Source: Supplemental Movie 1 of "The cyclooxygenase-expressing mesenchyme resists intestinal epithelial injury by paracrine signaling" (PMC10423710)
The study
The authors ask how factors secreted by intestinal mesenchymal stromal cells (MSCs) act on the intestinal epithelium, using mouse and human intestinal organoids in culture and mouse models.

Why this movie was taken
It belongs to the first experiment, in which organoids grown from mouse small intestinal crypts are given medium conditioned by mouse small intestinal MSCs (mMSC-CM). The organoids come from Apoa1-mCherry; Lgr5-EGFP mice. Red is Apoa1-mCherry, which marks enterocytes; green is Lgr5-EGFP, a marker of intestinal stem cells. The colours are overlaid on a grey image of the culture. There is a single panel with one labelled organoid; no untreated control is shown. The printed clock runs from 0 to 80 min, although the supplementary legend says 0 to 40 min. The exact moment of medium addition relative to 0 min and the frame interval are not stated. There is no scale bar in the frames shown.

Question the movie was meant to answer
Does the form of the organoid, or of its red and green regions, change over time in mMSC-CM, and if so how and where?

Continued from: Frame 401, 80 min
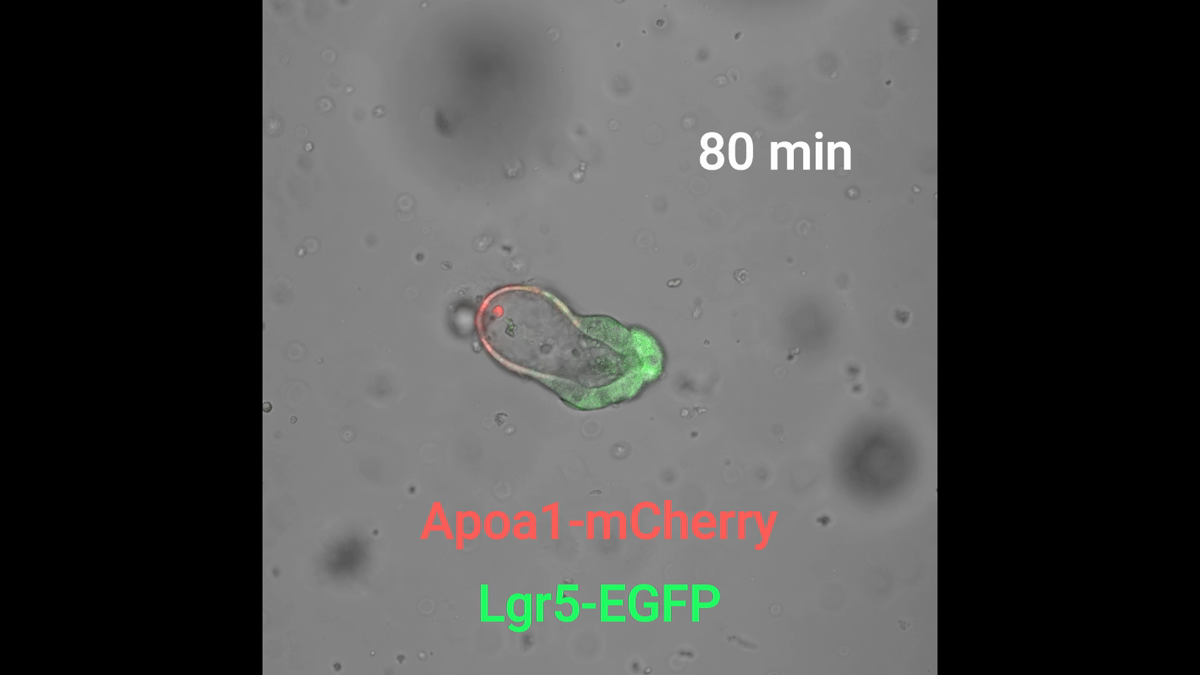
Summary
The organoid behaves as a sealed epithelial sac whose shape depends on luminal fluid and wall stiffness. Fluid probably enters by chloride secretion with water following; reduced absorption could contribute. At 0 min the Lgr5-EGFP crypt is thick-walled around a slit, and the Apoa1-mCherry enterocyte cap is about half as thick. By 16 min both compartments have inflated: the enterocyte wall has thinned most, and the crypt slit has opened widely. From 16 to 36 min the enterocyte end balloons by a further third in width. The crypt opens only until about 22 min; from 26 min it rethickens and narrows its cavity, suggesting active contraction or bending at the neck. Between about 38 and 46 min the lumen loses fluid, the bulb loses about a third of its width, and both walls thicken. It refills until about 64 min, empties partly within about 2 min, then refills slowly to 80 min. Slow filling with faster loss fits reversible leaks, though no breach is visible. Neither drop restores the enterocytes' 0 min thickness. At 80 min a thin enterocyte bulb joins a thick-walled crypt.

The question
Yes, the form changes, and differently by region. The Apoa1-mCherry region goes from a thick cap (0 min) to a thin distended wall (16 to 38 min), partly recoils (46 and 66 min) and is stretched again at 80 min. The Lgr5-EGFP region opens and thins until about 22 min, then regains a thick wall and narrow cavity by 46 min, which it keeps to 80 min with only small openings and closings. The two territories keep their order, so cells change shape rather than visibly changing identity. The movie clearly answers whether, how and where form changes for this organoid, but only partly answers the effect of mMSC-CM: there is one organoid, no control and no known addition time.

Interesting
1. The crypt rethickens while the enterocyte bulb is still full and growing (26 to 36 min). At the same bulb width it is about 40% thicker at 64 min than at 20 min, so its shape depends on history and not only on filling. Stem-zone cells may contract actively; in other mouse organoids, crypt shape under inflation is also history-dependent (PMC11999871). Moderately sure, since a tilt or focus shift could contribute. Test with 3D imaging of membranes and myosin, with and without blebbistatin.

2. The lumen fills slowly and empties faster, twice, the second time from a bulb about 15% narrower. The first leak may leave a weak point. The cycles are clear, the leak mechanism is moderately likely, and weakening is tentative. Test with a dextran preloaded in the lumen, junction imaging, and CFTR or cyclooxygenase/EP4 inhibitors, in mMSC-CM and control medium.

3. A round mCherry body appears beside the enterocyte wall at 46 min and lies in the lumen, still near the cap, by 56 min. It is probably a shed enterocyte, perhaps released by stretch or crowding on recoil; any link to the first leak is a guess. Test with membrane and caspase-3 reporters at faster intervals, blocking extrusion by inhibiting S1P signalling or Rho-kinase.

